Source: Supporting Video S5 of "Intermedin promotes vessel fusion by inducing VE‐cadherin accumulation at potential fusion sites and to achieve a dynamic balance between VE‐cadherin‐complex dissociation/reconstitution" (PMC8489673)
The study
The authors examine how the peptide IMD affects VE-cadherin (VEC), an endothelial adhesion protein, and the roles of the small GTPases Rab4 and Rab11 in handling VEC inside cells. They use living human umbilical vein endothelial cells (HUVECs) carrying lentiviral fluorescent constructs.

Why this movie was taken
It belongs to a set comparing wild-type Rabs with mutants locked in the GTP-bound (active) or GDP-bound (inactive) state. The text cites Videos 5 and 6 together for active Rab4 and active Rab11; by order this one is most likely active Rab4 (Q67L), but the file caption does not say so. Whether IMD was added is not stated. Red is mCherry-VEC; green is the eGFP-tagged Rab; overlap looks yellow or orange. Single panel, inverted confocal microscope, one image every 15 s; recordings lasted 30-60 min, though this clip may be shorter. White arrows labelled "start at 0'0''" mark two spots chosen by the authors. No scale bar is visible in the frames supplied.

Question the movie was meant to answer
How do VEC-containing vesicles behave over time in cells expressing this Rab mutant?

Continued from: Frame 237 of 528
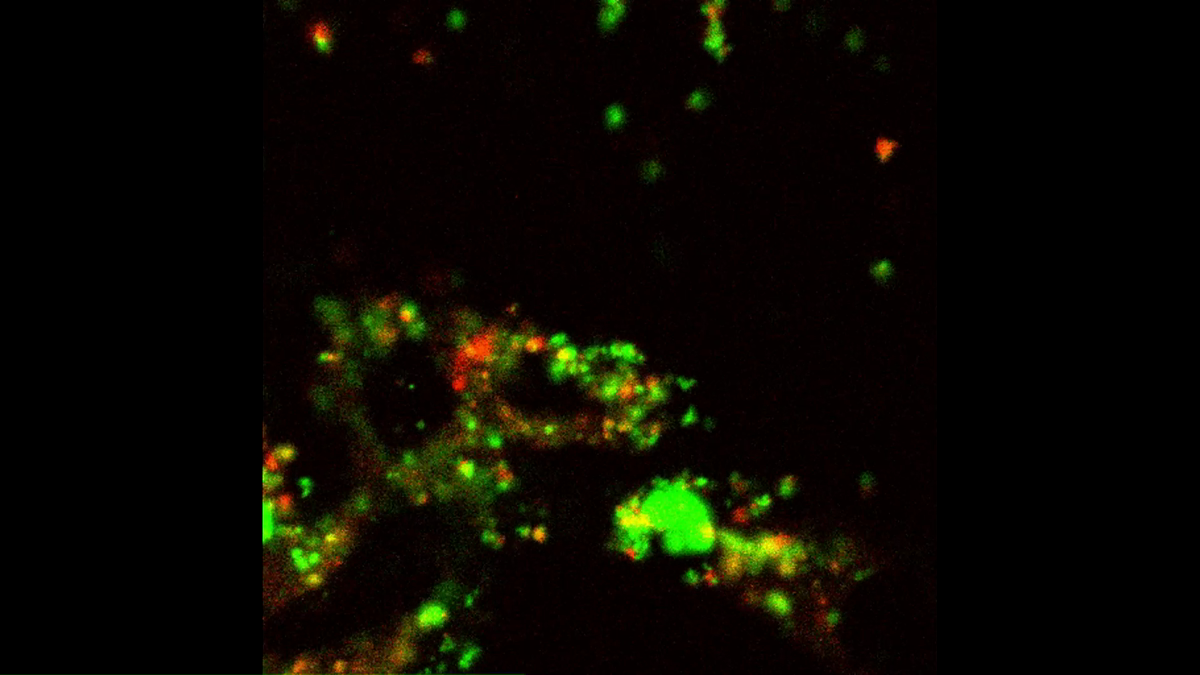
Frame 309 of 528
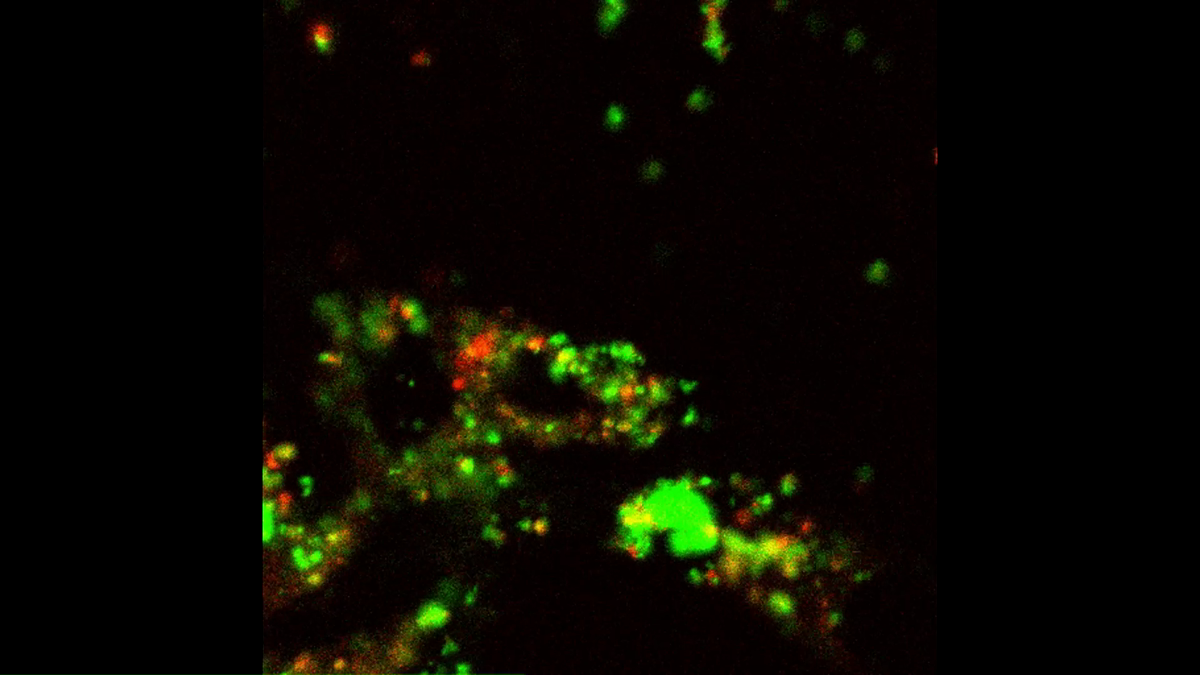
VEC transport is now more directional at the periphery. The isolated, probably marked VEC-rich carrier creeps away from the clusters, dims as it jumps outward, then brightens and crosses the field edge until only a sliver remains. This pause-and-jump pattern suggests intermittent motor-driven transport, so back-and-forth shuttling no longer describes its whole journey. Its destination is unseen, so leaving view is not evidence of delivery to a junction.

The mobile Rab endosome also leaves the field, ending the chance to see it meet its VEC-rich neighbour again. A small mixed carrier sharpens beside a nearly stationary Rab endosome, close to where a faint VEC haze had been, so it is probably the carrier seen flickering before. It passes round the endosome to its other side, lingers, then dims from view. The endosome's own VEC signal stays flat, arguing against substantial transfer. Late on, a small VEC-rich carrier appears outside the cluster beside the large Rab mass and shifts inward, its source unknown.

The main cluster holds its arrangement, and the large Rab mass keeps creeping. VEC signal is now about a quarter below its start everywhere, which fits bleaching and hides any modest loss from the central store.

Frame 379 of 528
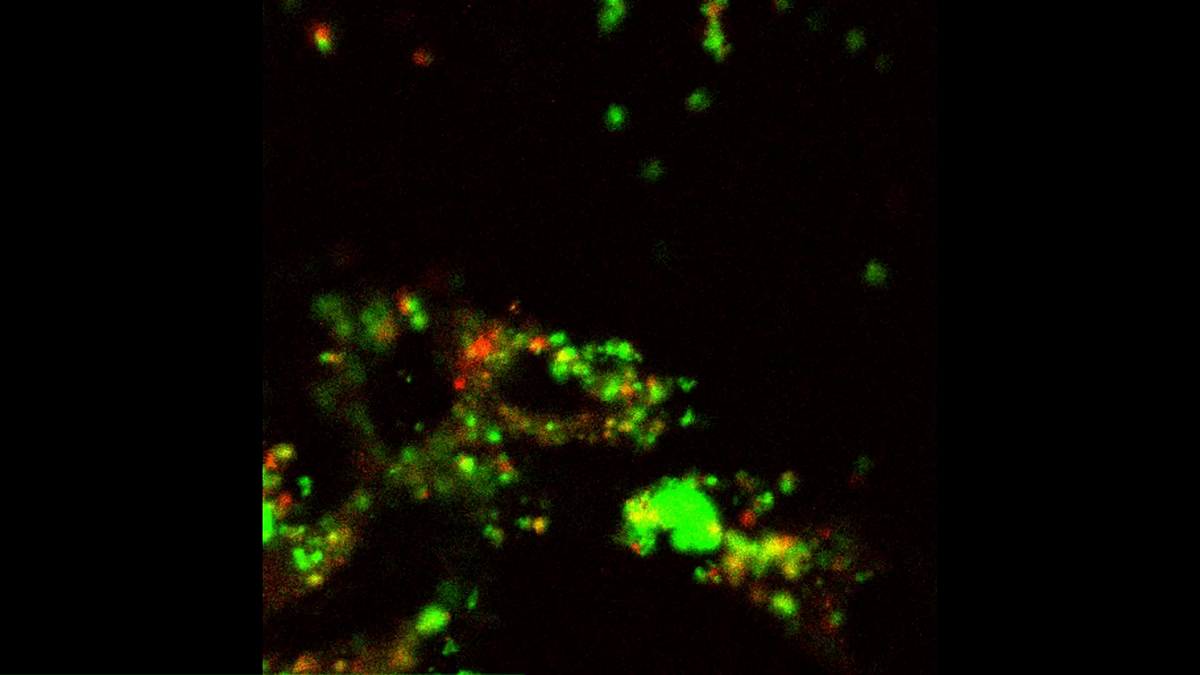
VEC-bearing carriers keep making discrete trips outward. A small carrier holding VEC and some Rab appears beside the nearly stationary Rab endosome, about 30 s after the previous carrier dimmed on that endosome's other side, so it is probably the same one coming round. It separates by about one endosome diameter, pauses, then jumps twice farther into the sparse cytoplasm and dims out of view. Its net outward path, with pause and jumps, favours intermittent microtubule transport over diffusion. Budding from the endosome is possible but less likely, because a similar carrier was already there, no neck is seen and the endosome does not shrink.

The VEC-rich carrier at the field edge partly re-enters, shifts along the border and disappears again. This tempers the earlier directional reading: reversals continue even after long excursions, and delivery remains unseen.

At the main cluster's margin, one mixed structure resolves into more distinct Rab lobes, probably by turning or rearranging, and tiny VEC specks flicker nearby. The clusters otherwise hold their arrangement, while the large Rab mass has crept by almost a fifth of its width with its neighbours. VEC keeps fading across the whole field as Rab stays steady, so this traffic cannot be read against the size of the central VEC pool.

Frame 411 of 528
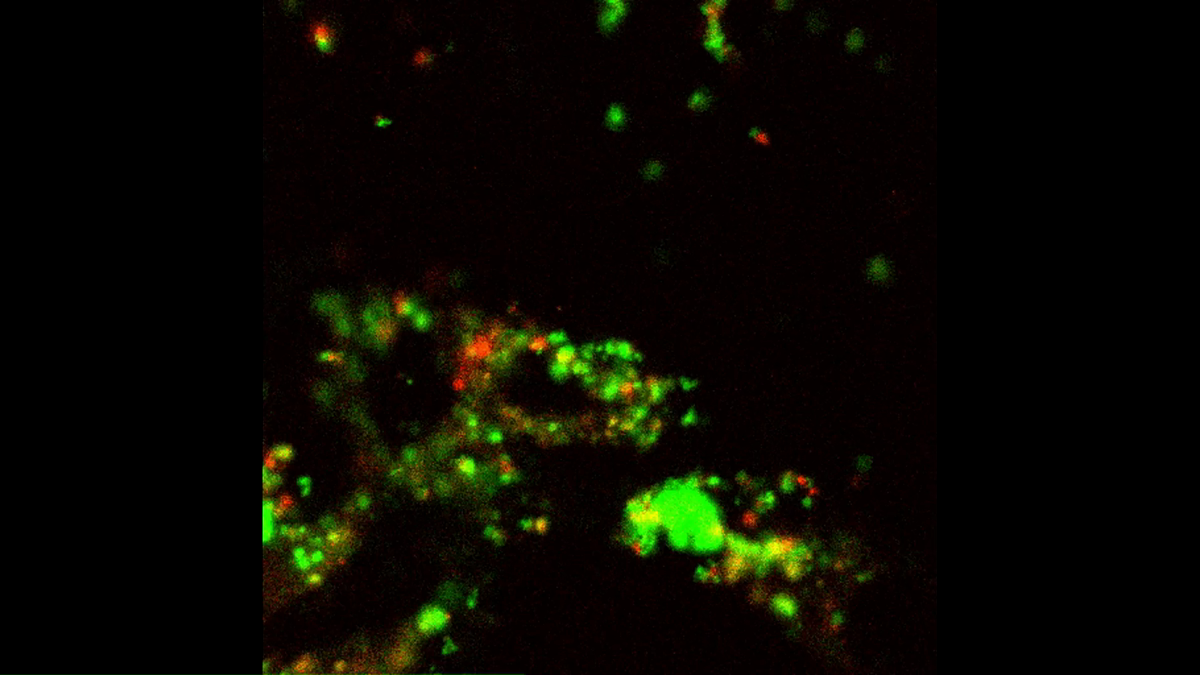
VEC carriers keep surfacing in the sparse cytoplasm. Close to where the outbound carrier dimmed, a faint VEC signal holds almost the same place for several scans, then sharpens into a VEC-rich carrier with Rab at one end, probably the same carrier coming back into focus. Near the tip of an elongated chain of Rab-bearing endosomes, a faint haze holding both markers appears clear of the chain, then shifts over two scans until it abuts the tip, so something is arriving there at another depth. Elsewhere, a small Rab carrier appears, becomes lobed and fades.

Beside the large Rab mass, a VEC carrier that began at the margin of the mass's neighbouring endosome cluster travels about three endosome diameters in 45 s, with a Rab spot at its side, and comes to rest against a mixed endosome. It then lengthens into a curved chain of VEC specks with Rab near one end, perhaps a stretching tubule or linked vesicles. Its inbound path argues against budding from that endosome. The mass's lower edge becomes slightly notched, weakly favouring clustered endosomes over a rigid aggregate. The main cluster otherwise holds, while VEC continues its field-wide fading.

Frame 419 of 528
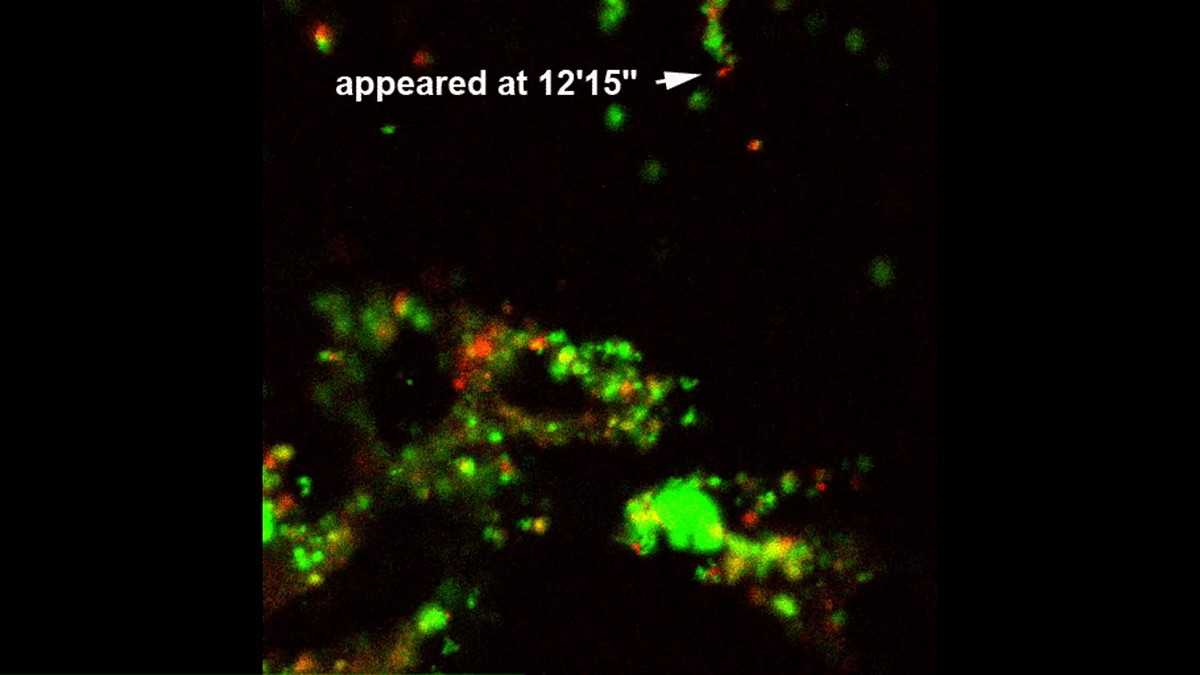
A VEC-rich carrier now lies just beyond the tip of the elongated chain of Rab-bearing endosomes in the periphery, which the authors time at 12'15''. It is a sharp VEC streak, with a small mixed spot between it and the tip. Since the faint two-marker haze had been moving up to this tip over the previous scans, the likeliest reading is that this carrier has come into focus after arriving from elsewhere. A VEC-rich tubule or bud leaving the chain, as happens on recycling endosomes in other cells, is not excluded, because the haze cannot be linked to the streak with certainty. No neck is resolved.

Beside the large Rab mass, the curved VEC chain has become a shorter pair of specks farther from the mixed endosome, which looks rounder. This fits a separate carrier that touched the endosome rather than a fixed extension of it. In the sparse cytoplasm, one mixed carrier becomes more compact as its Rab end dims, and another shifts as its VEC end fades, probably through turning or focus changes. The main clusters keep their arrangement.

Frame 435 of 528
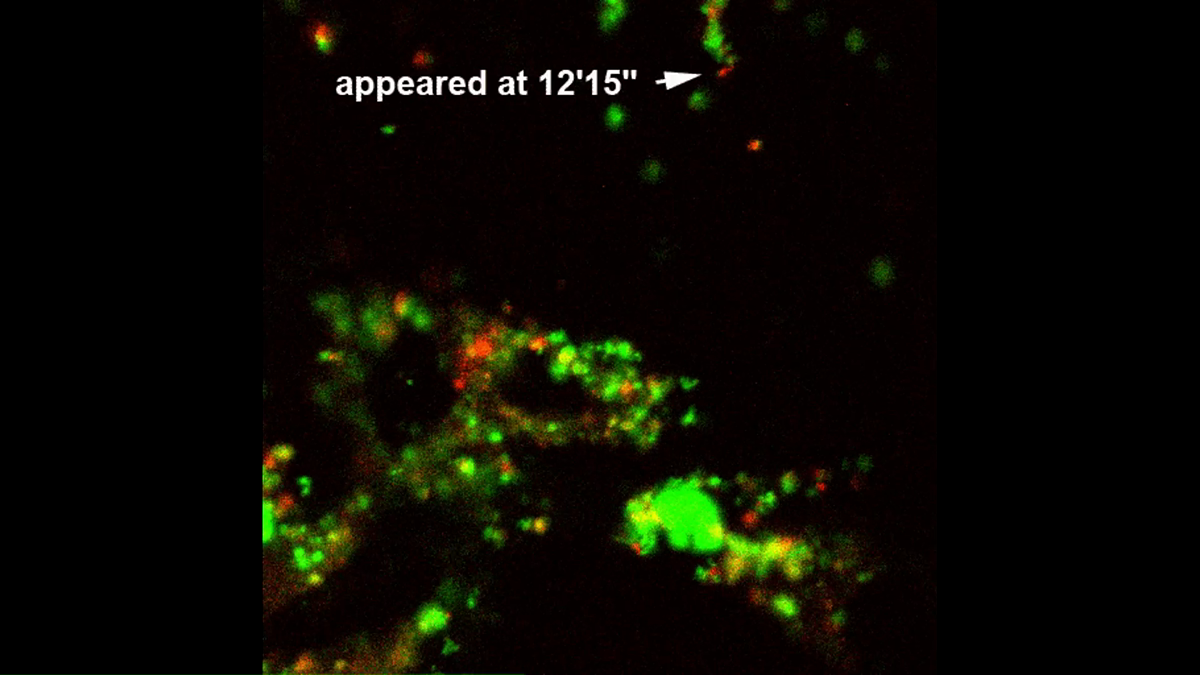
The endosomes have not visibly changed. The VEC streak just beyond the tip of the Rab-bearing chain keeps its place and shape, with the small mixed spot still between them, and even the speckled signal in the clusters repeats. This is almost certainly the single 12'15'' scan held while its label flashes off and back on, so the streak's stillness does not show that it is tethered to the chain or that a bud has stalled before release.

The choice between arrival from another depth and budding therefore rests on the earlier haze near the tip, which favours arrival. If the streak is a forming carrier, later scans should show it drawing away while the chain's tip loses VEC; a visiting carrier would move or fade without the chain changing. The lone carriers in the sparse cytoplasm and the VEC specks beside the large Rab mass likewise give no new information about their motion.

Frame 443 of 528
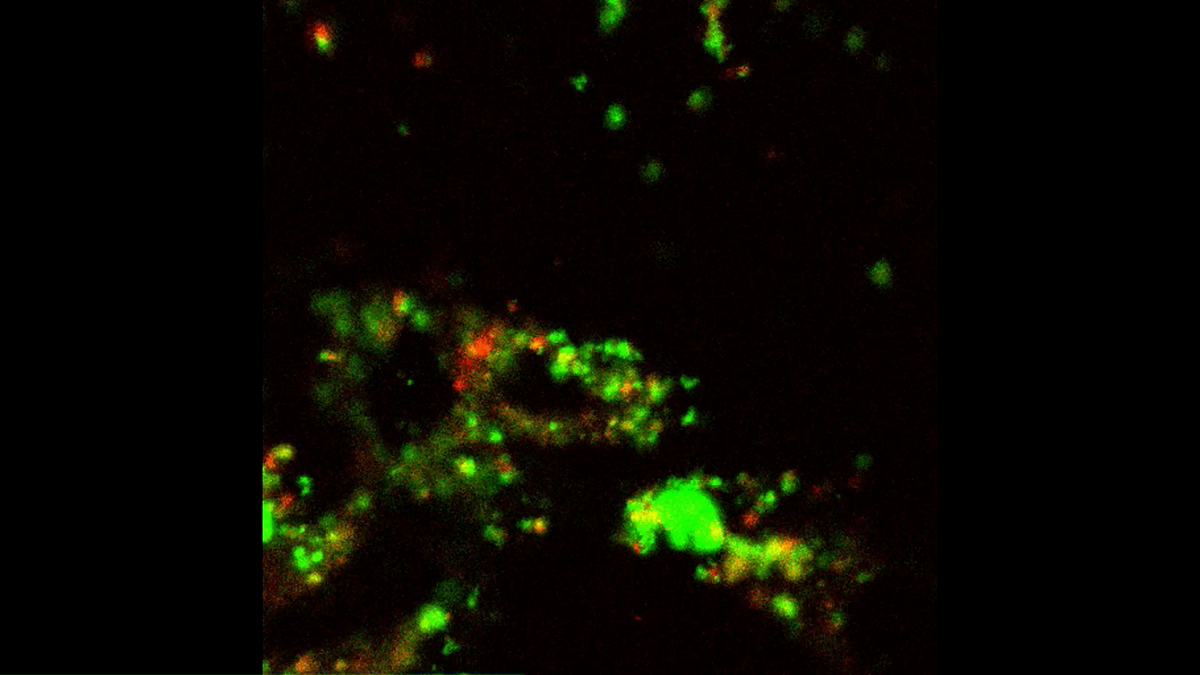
The VEC streak beyond the Rab-bearing chain now draws away. It has shifted sideways and slightly outward, leaving a clear dark gap, and shows VEC at one end and mixed VEC and Rab at the other, while the small mixed spot that lay between it and the chain's tip is gone. The spot and streak were therefore probably the two ends of one carrier, which has swung free. The chain's tip looks unchanged, so a carrier that arrived, touched and moved off explains this at least as well as release of a new bud; no neck was seen.

In the sparse cytoplasm, the lone VEC-rich carrier moves outward and almost fades, and the small Rab carrier shifts and dims, with a VEC speck at its edge, probably leaving focus. A lobed Rab carrier now lies near a steady Rab endosome. That spot was empty in the previous scan while the label was off, so it arrived within one 15 s interval, by a fast run or a change of depth. The VEC specks beside the large Rab mass dim. The clusters keep their arrangement, and the VEC fading remains field-wide.

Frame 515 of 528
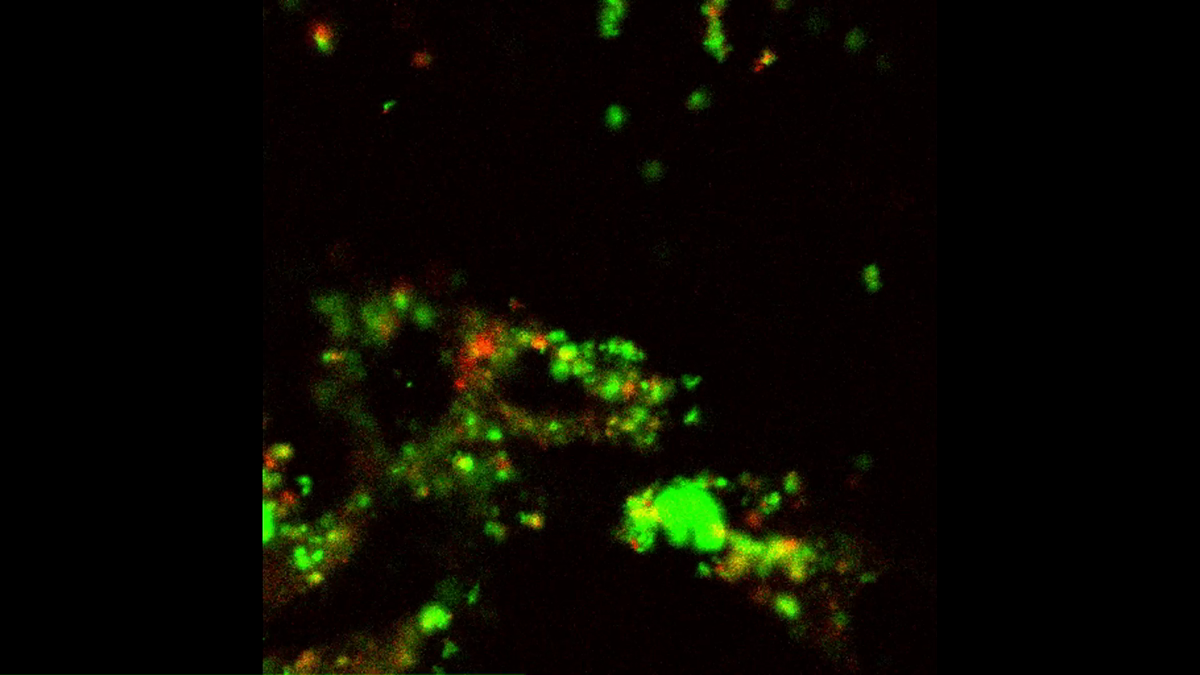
The carrier near the tip of the Rab-bearing chain stays nearby. Carrying both VEC and active Rab, with the same VEC-rich and mixed ends throughout, it swings back almost to the tip, moves away, approaches again and ends slightly farther out than it began. Such confined motion fits loose tethering or opposing motors, and the chain shows no clear loss of VEC beyond the general fading.

The lone VEC-rich carrier in the sparse cytoplasm behaves differently. It brightens, with some Rab at one end, steps outward by about five of its own widths, slows, then vanishes. The spacing of earlier sightings suggests this is the same carrier that first appeared at 2'0''. Motor transport followed by a focus change is likely; fusion with the plasma membrane is possible, but not shown.

A small Rab carrier with VEC at its edge shuttles with little net travel. The far mixed carrier, a dim round spot for minutes, sharpens into two lobes as it comes back into focus. Beside the large Rab mass, a VEC carrier nears a mixed endosome, then dims without clear transfer. The clusters keep their arrangement, but VEC has faded by about a third across the field while Rab has not, so depletion of the central store cannot be judged.

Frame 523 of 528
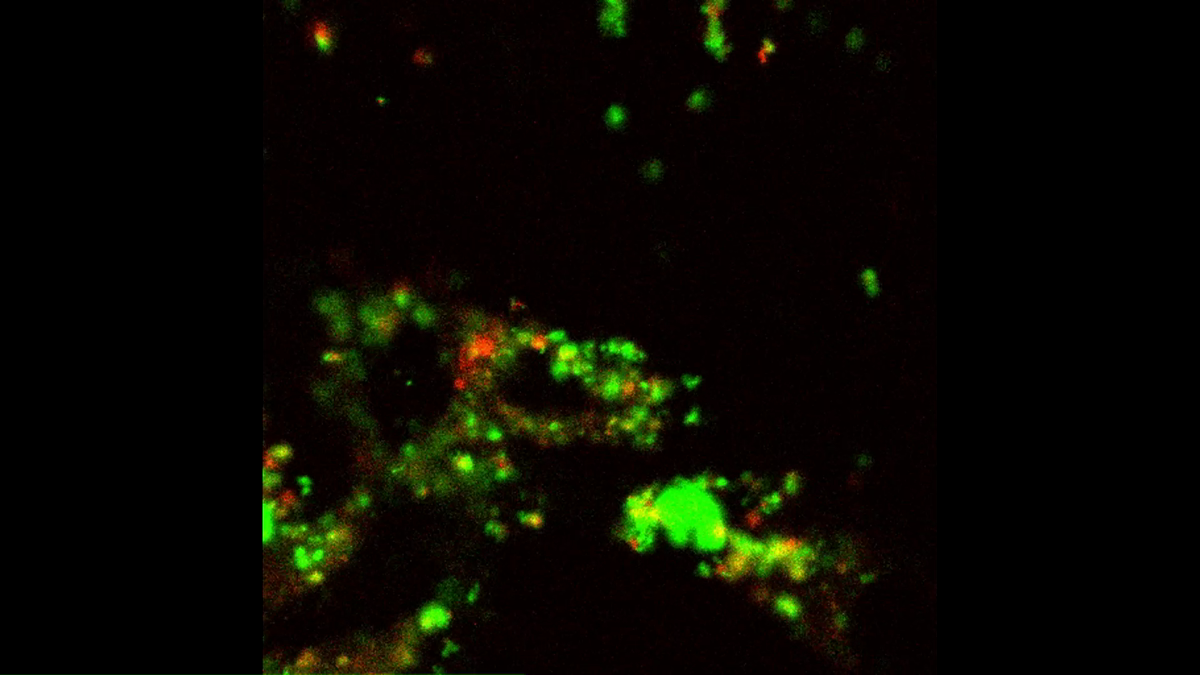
In the last scan, the peripheral carriers make only small steps and turns, while the clusters and the large Rab mass keep their arrangement. The carrier near the tip of the Rab-bearing chain turns more upright, with its VEC-rich end now clearly apart from its mixed end, but the gap to the chain hardly changes. This fits the loose confinement suggested earlier. The small Rab carrier steps about its own width away and becomes more compact, with its Rab overlapping VEC; turning or leaving focus explains this more simply than loss of Rab. A Rab-rich endosome alone in the cytoplasm swings its long axis with little travel.

The clip spans sixty 15 s steps, or 15 min. Over that time, cells with this probably active Rab kept VEC carriers moving, sometimes far and often reversibly. VEC signal fell by about a third over the whole field, lone stationary endosomes included, while Rab signal stayed within a few percent. That points to mCherry bleaching and leaves any real drain on the central store unmeasured. No fusion or delivery to a junction was resolved, and without a wild-type comparison the Rab's own contribution cannot be judged.

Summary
These endothelial cells hold VE-cadherin (VEC) in a mixed endosomal system: crowded clusters, single stationary endosomes and a few mobile carriers, some bearing the probably active Rab. The clip holds 61 scans over 15 min. In the first 2 min, carriers jitter, reverse and change shape. At the authors' 2'0'' (1'45'' by scan count) a two-part carrier with VEC and Rab appears in sparse cytoplasm. It sharpens and blurs at successive positions, passes round a stationary Rab endosome, then steps outward until it vanishes at about 14'45''. These sightings are probably one carrier changing depth, because a faint VEC haze bridges many of the gaps. A mobile Rab endosome repeatedly nears a VEC-rich neighbour until about 6'30'' without visible fusion. The isolated marked VEC carrier shuttles, crosses the field edge by about 9 min, and briefly re-enters. From about 11'30'' a two-marker haze moves to the tip of a Rab-bearing chain and is in focus there at 12'15'', so that carrier more probably arrived than budded. It then swings to and fro close by.

The clusters keep their arrangement, but the large Rab mass and adjoining endosomes creep steadily together. VEC signal falls by about a third across the field, lone stationary endosomes included, while Rab signal is unchanged. Two companion movies show similar VEC fading, so mCherry bleaching is the likeliest cause; real depletion cannot be measured here.

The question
The movie answers this partly. VEC carriers stay mobile with this Rab mutant, but behave unequally: most remain clustered, some jitter or reverse, and a few travel far. Frames 1, 65 and 237 show the isolated carrier pausing, then shifting; by frame 309 it is crossing the field edge. Frames 73–508 show the probable long journey of the two-part carrier, and frames 395–523 one arriving and moving near the chain. Overlap is partial and changeable, so some VEC travels with the Rab and some apparently with little. No fusion, junctional delivery or recycling is resolved. Without an identified wild-type or inactive Rab, the mutant's effect cannot be judged; its identity and IMD treatment are also unconfirmed.

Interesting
1. Several single Rab endosomes stay within about a tenth of their own diameter for 15 min while others nearby travel (frames 1–523). They may be tethered to the cytoskeleton or other organelles. I am confident of the contrast, not the cause. Co-image microtubules, actin and ER, then depolymerise each filament system.

2. One far endosome keeps VEC on one side and Rab on the other throughout, with an almost constant separation. The mobile endosome's VEC-rich neighbour has a similar lasting Rab patch, facing a different way, so a uniform channel offset is unlikely. These could be stable sorting domains or docked vesicles. Use simultaneous two-channel super-resolution imaging or correlative electron microscopy.

3. The large Rab mass and its neighbours move together by about a fifth of the mass's width at a steady pace, while the main cluster and lone endosomes shift little. Cell migration, contraction or local cytoskeletal pulling could do this. The shift is measured, its cause a guess. Track membrane, nucleus and actin, with and without myosin inhibition.

